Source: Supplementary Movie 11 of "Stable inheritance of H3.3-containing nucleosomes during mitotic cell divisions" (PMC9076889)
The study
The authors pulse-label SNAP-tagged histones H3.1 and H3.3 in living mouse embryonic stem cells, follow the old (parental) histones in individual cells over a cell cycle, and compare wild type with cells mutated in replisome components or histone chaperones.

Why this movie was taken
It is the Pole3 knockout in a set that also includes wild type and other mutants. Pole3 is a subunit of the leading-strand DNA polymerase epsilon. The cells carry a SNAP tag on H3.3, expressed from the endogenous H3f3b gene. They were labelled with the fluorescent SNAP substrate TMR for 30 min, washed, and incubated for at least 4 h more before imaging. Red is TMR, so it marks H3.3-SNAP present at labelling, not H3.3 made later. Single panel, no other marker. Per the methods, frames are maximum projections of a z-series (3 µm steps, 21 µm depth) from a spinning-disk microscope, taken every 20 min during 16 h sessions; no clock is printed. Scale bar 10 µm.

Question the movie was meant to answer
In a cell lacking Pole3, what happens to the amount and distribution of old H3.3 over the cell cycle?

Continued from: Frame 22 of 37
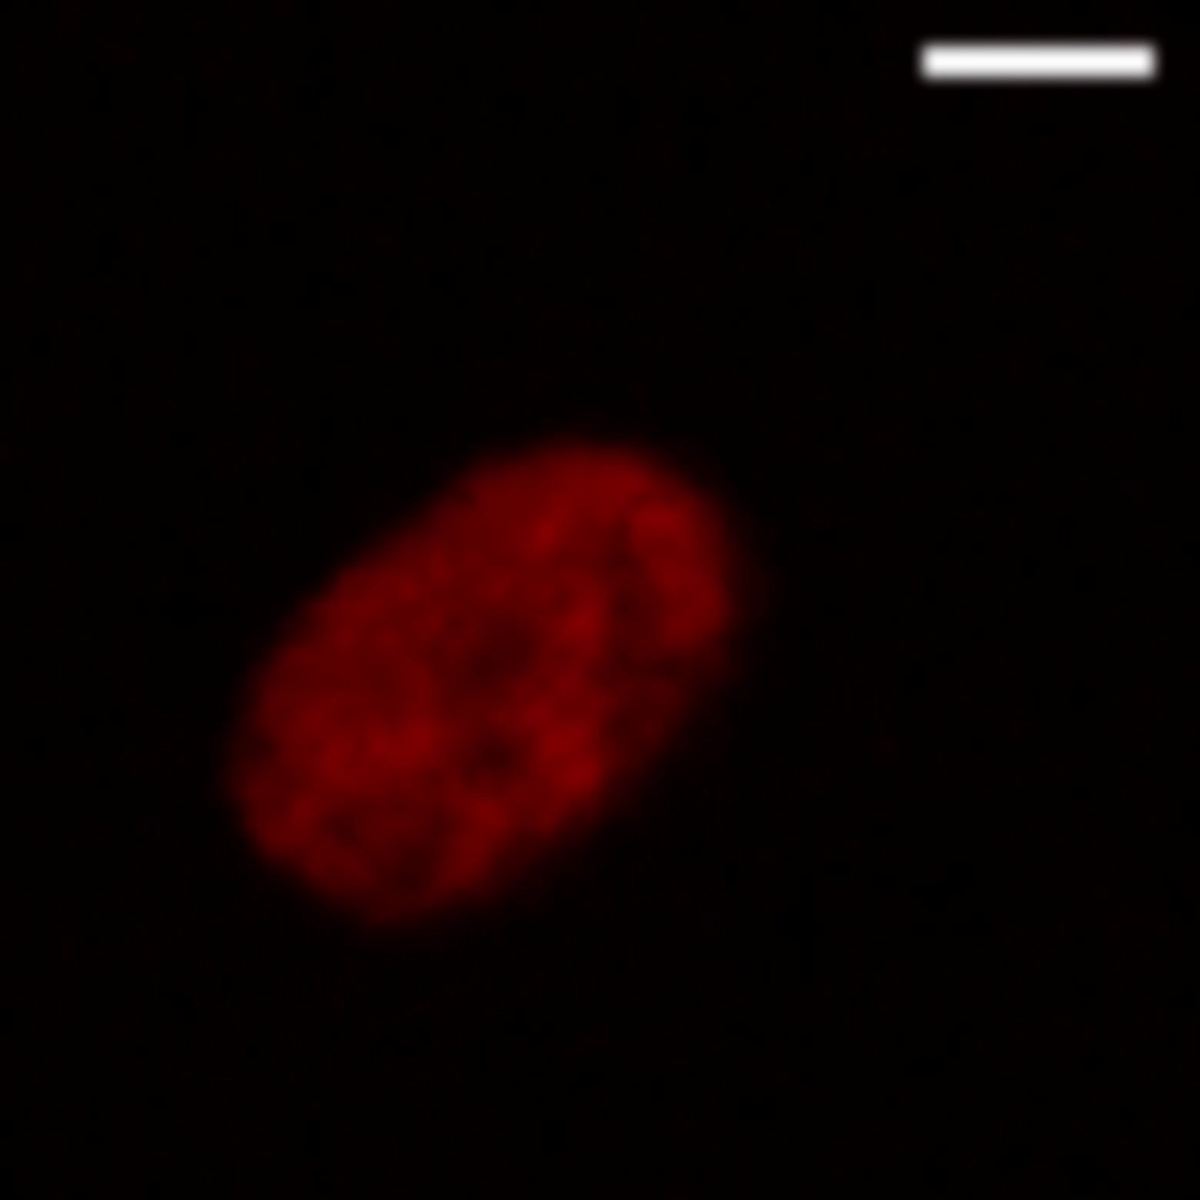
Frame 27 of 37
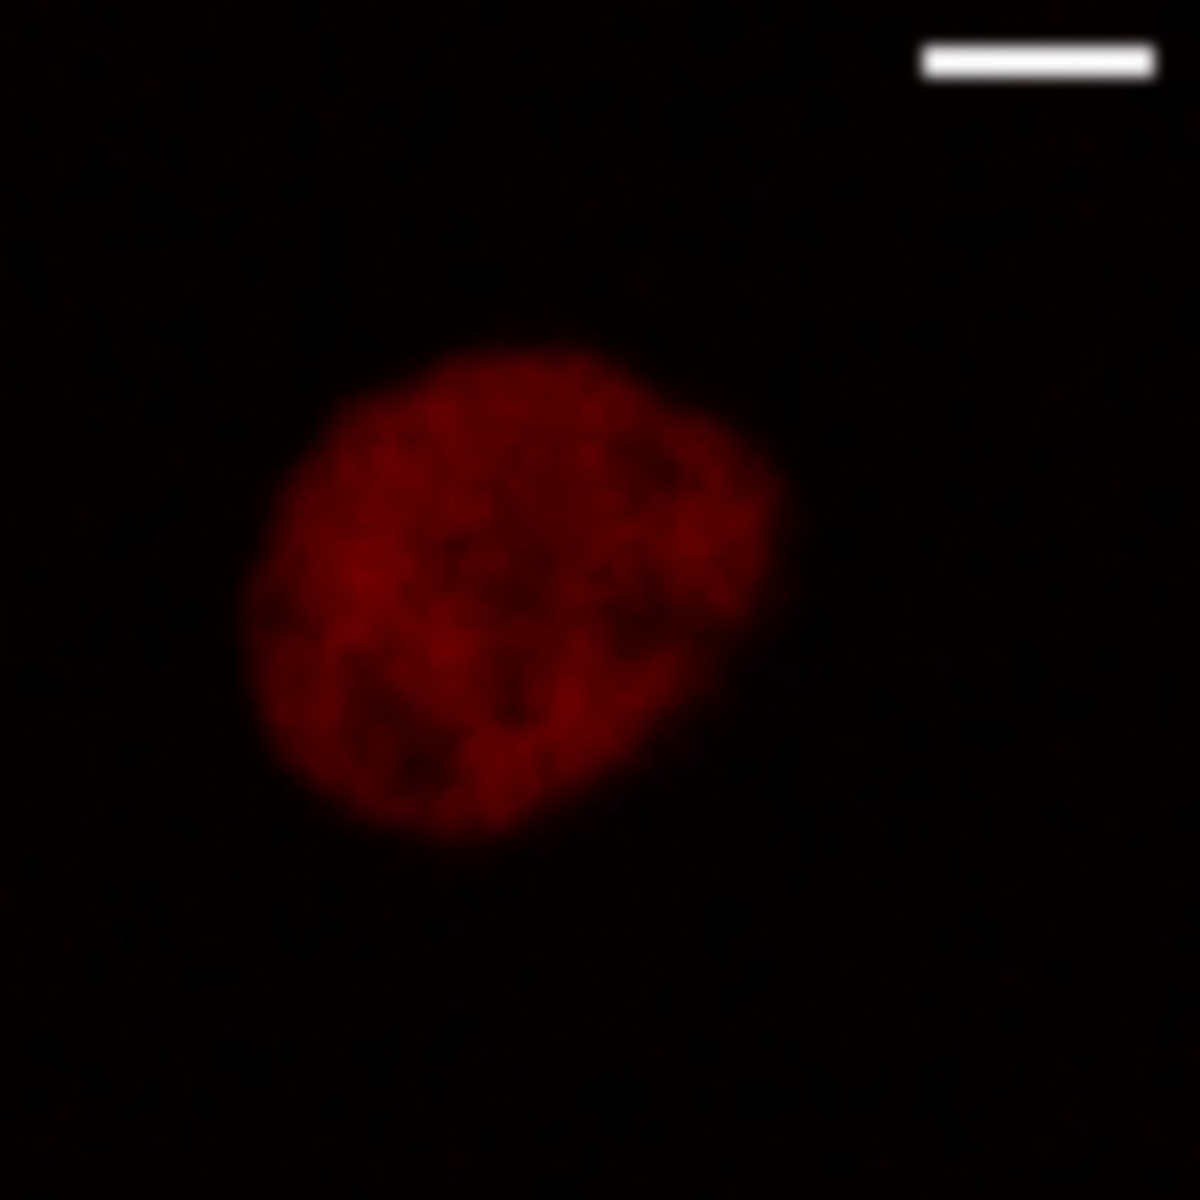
The nucleus is squeezed, then opens into a broader, rounder shape, still holding its old H3.3 in uncondensed interphase chromatin. A shallow notch appears on one flank at 40 minutes; by 60 minutes it has smoothed, while a sharper cleft partly sets off a lobe at one end. That cleft is gone 20 minutes later, so this is reversible deformation, not nuclear division, probably from cytoskeletal or neighbour forces.

Width grows from about 15 to 19–20 µm with little change in length, mostly between 40 and 80 minutes, raising projected area by roughly a fifth. The label dims by a similar amount, chiefly as the nucleus broadens. Flattening or release from compression best fits such fast expansion; growth through S or G2 may contribute, but slow histone loss or bleaching cannot be excluded. The chromatin-poor regions, probably nucleoli, show more clearly, especially in the former lobe, as expected if a flatter nucleus leaves less chromatin above and below them.

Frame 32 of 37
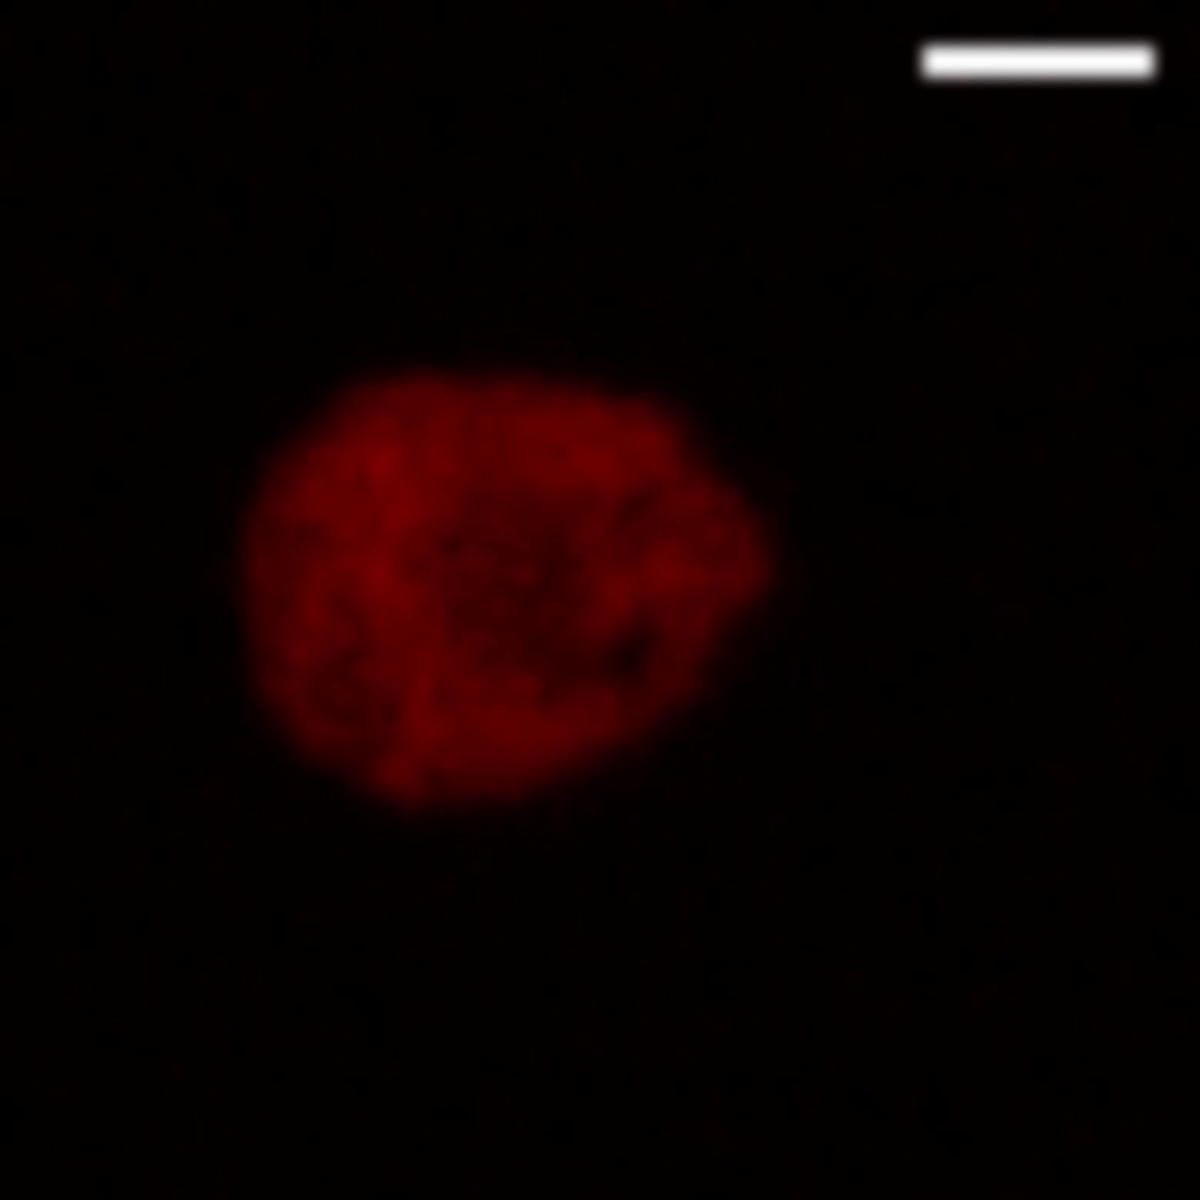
The nucleus stays broad and in interphase for most of these 100 minutes, then becomes more compact in the last 20, with its old H3.3 still retained. It rounds up briefly at 20 minutes, spreads again, and finally loses about a tenth of its projected area as one end narrows to a blunt point. The label brightens slightly at the most compact moments. Since histones made after labelling are dark, this must be the same pool packed into less area or seen at a better focus. That supports spreading as a cause of the earlier dimming, though slow loss or bleaching remains possible. Cytoskeletal or neighbour forces probably drive the shape change.

The central chromatin-poor area becomes irregular and deeper by 60–80 minutes, then looks like a broad thin area ringed by denser chromatin, while the region near the opposite end fades. Nucleoli shifting or overlapping as the nucleus tilts would explain both. This late contraction could precede mitosis, but the chromatin shows no condensed chromosomes.

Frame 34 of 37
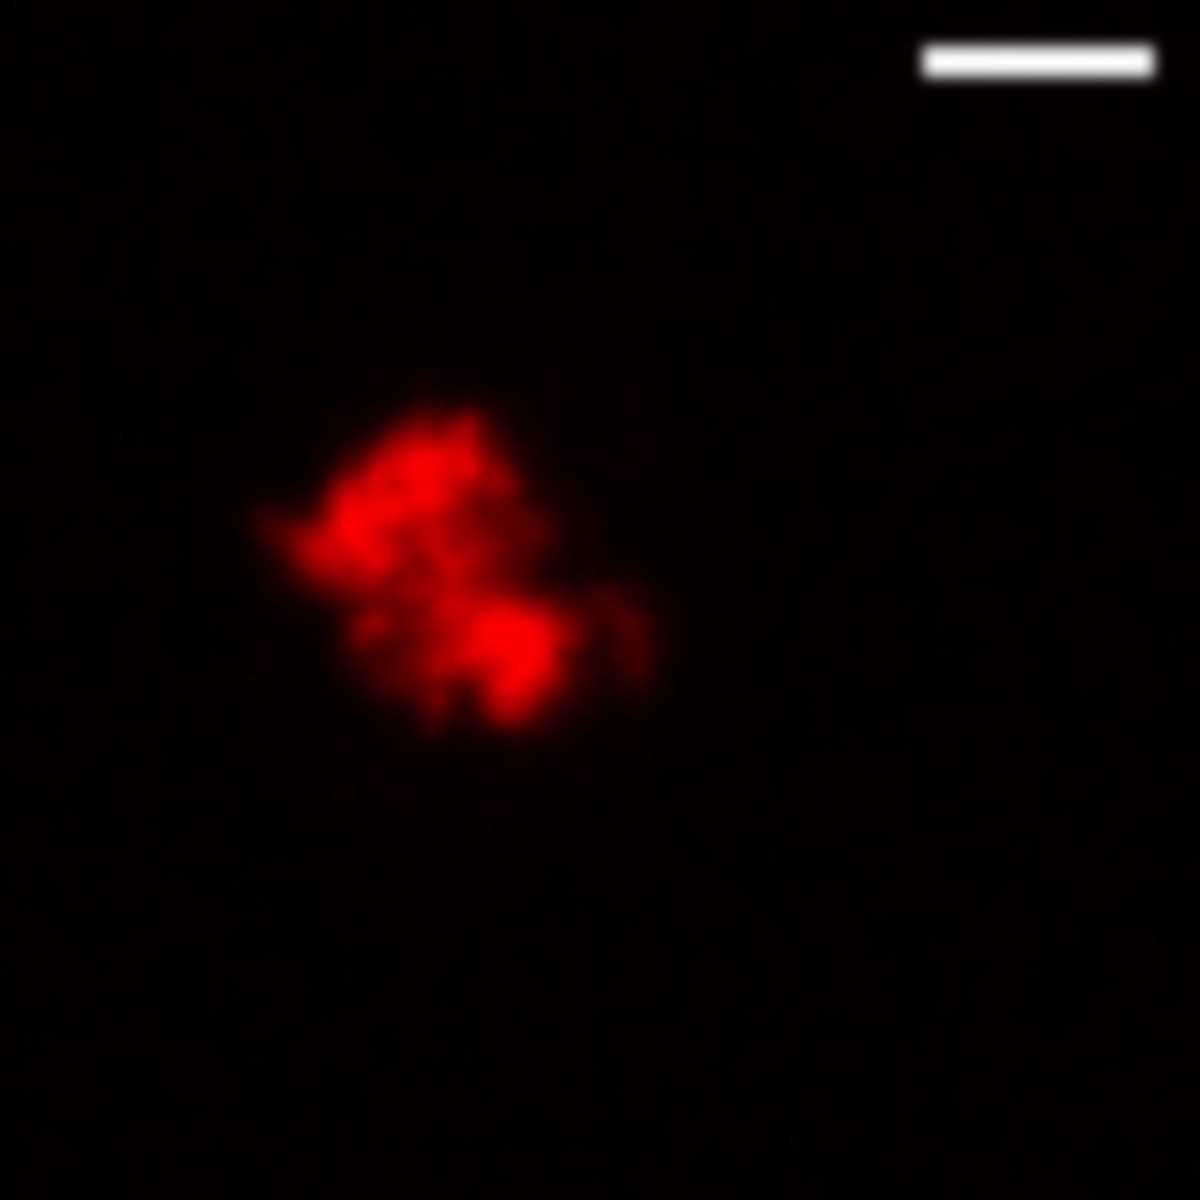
The cell has entered mitosis and packed its old H3.3 into condensed chromosomes. Twenty minutes earlier the chromatin was already coarser and more clumped inside a still-smooth nucleus, probably late G2 or early prophase; by now the nuclear outline is gone and irregular chromosome masses with projecting arms occupy roughly a third of the former area. Envelope breakdown, though unlabelled, is implied. The uneven clumps and a faint outlying piece best fit prometaphase, with chromosomes not yet aligned; early anaphase with lagging chromosomes is less likely but possible.

The label more than doubles in brightness, and since newer H3.3 is dark, this is the retained pool compacted by condensin, not a gain. Little label surrounds the chromosomes, so old H3.3 stays chromatin-bound.

Mouse ES cells typically cycle in 12–14 h, so the preceding 10–11 h probably included much or all of S phase. Earlier gradual dimming may therefore include dilution during replication, while a substantial old pool clearly survived it.

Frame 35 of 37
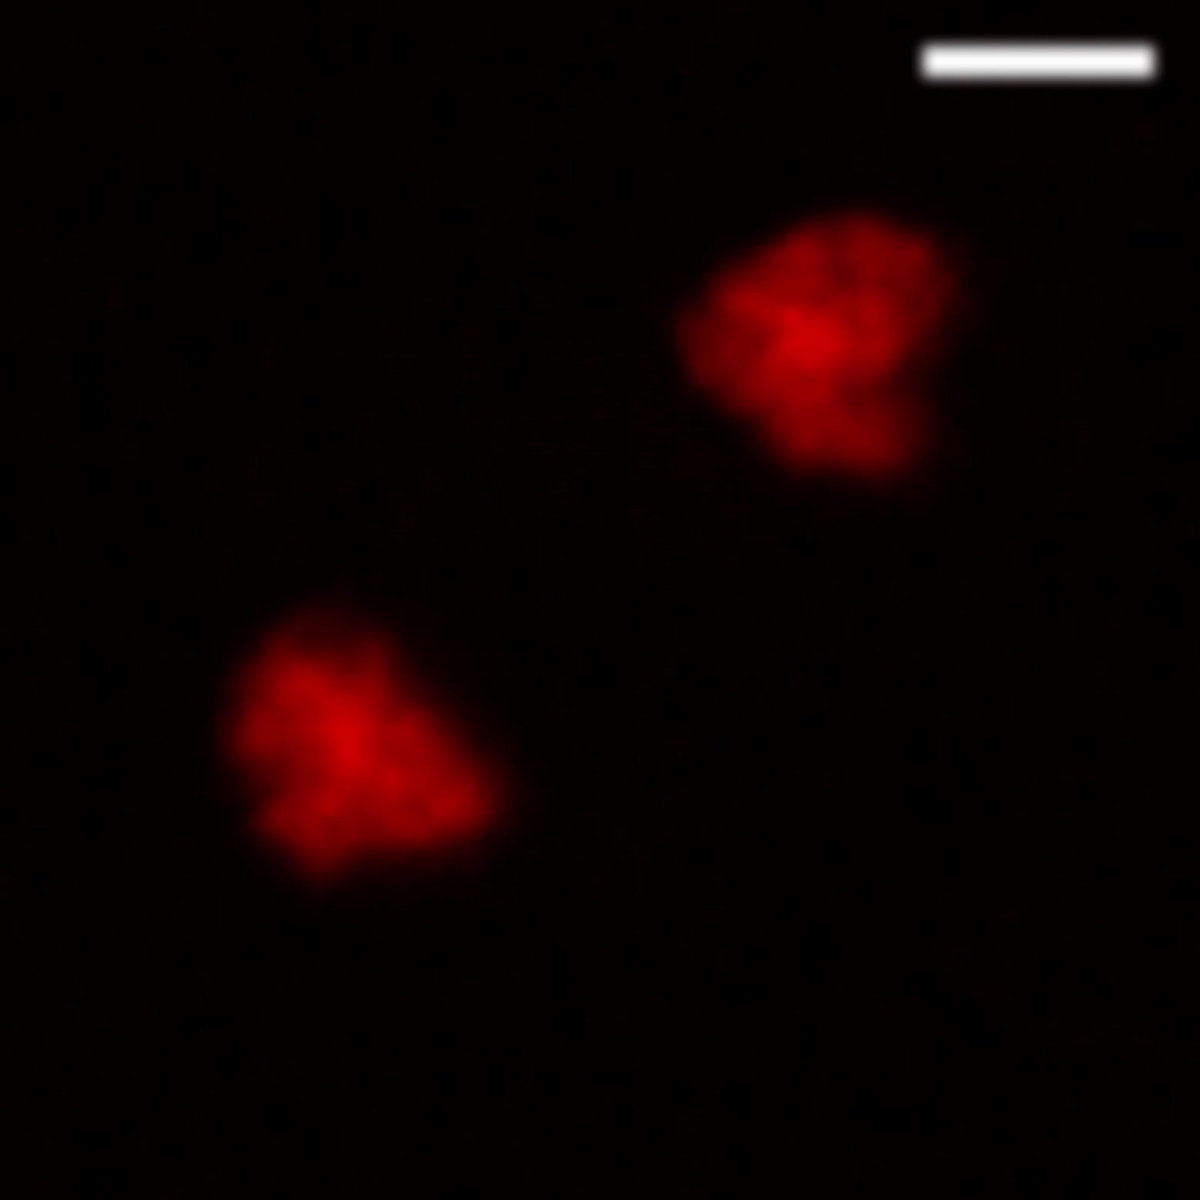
The cell has finished anaphase and divided its old H3.3 between two daughter nuclei, now about 27 µm apart and probably in telophase or earliest G1. Both are lobed, about 11 µm across and finely textured, without distinct chromosome arms, so the chromatin is already decondensing. The label dims to roughly three-quarters of its mitotic brightness; because the brightest chromosomes reached the top of the display range, the true fall is probably larger. Halving alone need not dim it, since each daughter also holds half the chromatin; unpacking does.

The daughters separate roughly perpendicular to the long axis of the earlier chromosome mass, which favours a forming metaphase plate there over anaphase. They leave no visible bridge, lagging piece or micronucleus, so the faint outlier probably joined one set.

Summed over each nucleus, the label is equal within about 2%, and the two together nearly match the mother's just before mitosis. So inheritance is near-equal and division itself costs little old H3.3. This does not rule out a lagging-strand bias: leading and lagging segments alternate along each chromatid because forks move both ways from origins, so whole-nucleus totals would average it out.

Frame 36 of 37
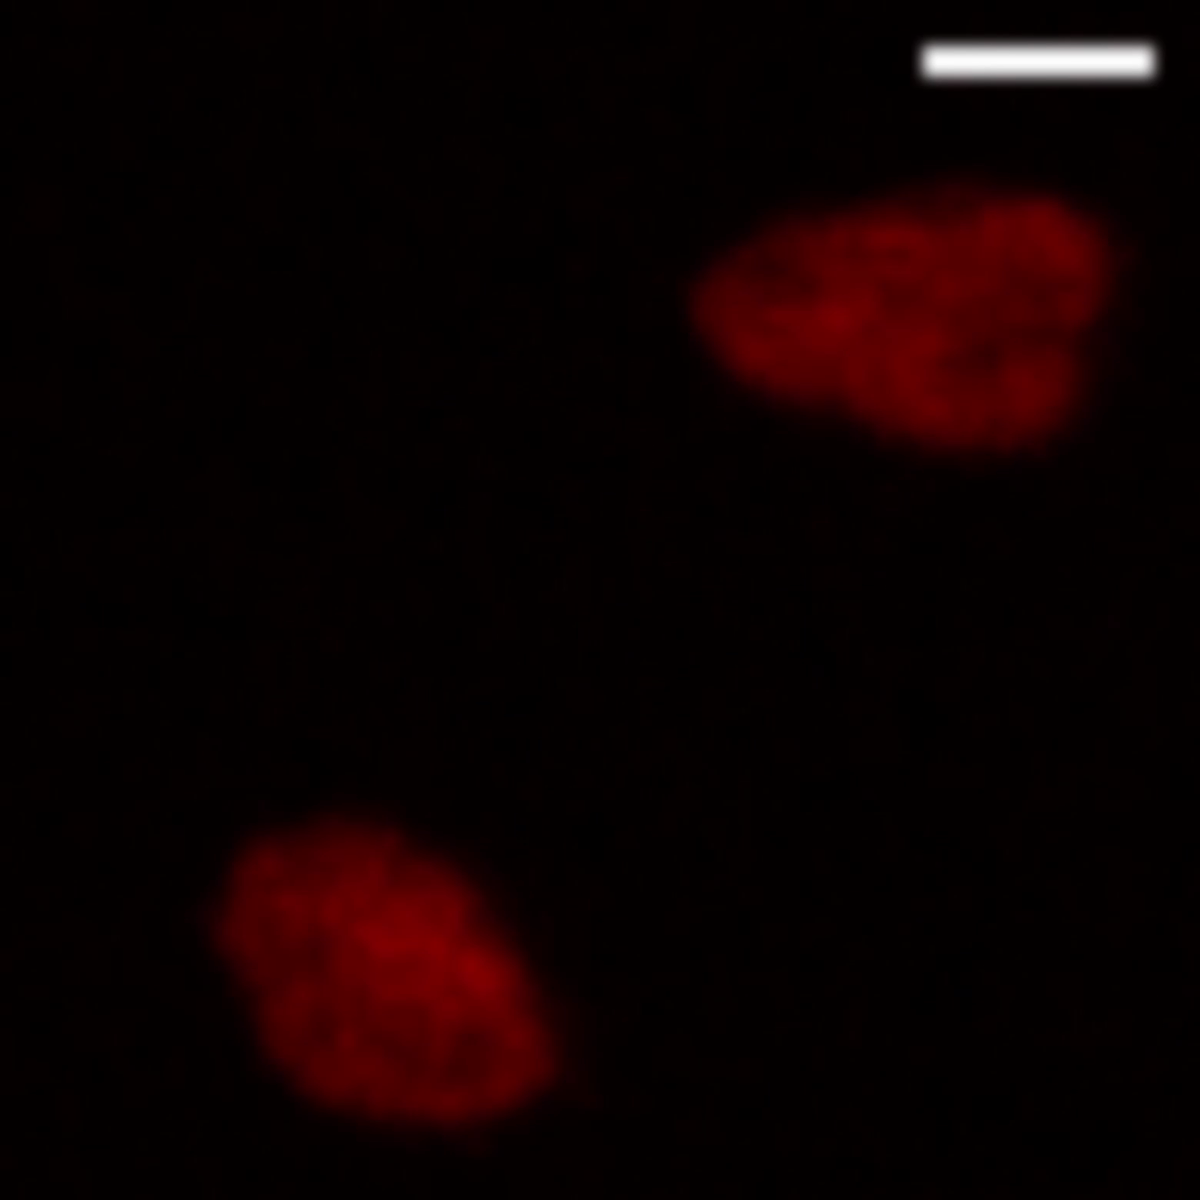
Both daughters have entered early G1 and are rebuilding interphase nuclei, unpacking their inherited old H3.3 as they swell. In 20 minutes the lobed masses become longer bodies about 16–18 by 11 µm, with projected area up by more than half. One is a smooth oval; the other tapers at one end and keeps a small cleft at its blunt end, probably left from its lobed telophase shape. In other cells, import through the re-formed nuclear envelope and chromatin decondensation drive this growth; flattening as the daughters respread probably adds to it.

The label dims by roughly 40%, about what spreading the same pool over that area predicts, so no extra loss of old histones is needed. Almost none appears outside the nuclei. Small chromatin-poor patches emerge in both, perhaps nucleoli reassembling.

The daughters move from about 27 to 37 µm apart, mostly through one travelling some 10 µm, probably by respreading and migration after cytokinesis. That daughter, the smooth one, is slightly brighter and a little more compact, while its summed label matches its sister's within about 6%, so the difference does not show unequal inheritance.

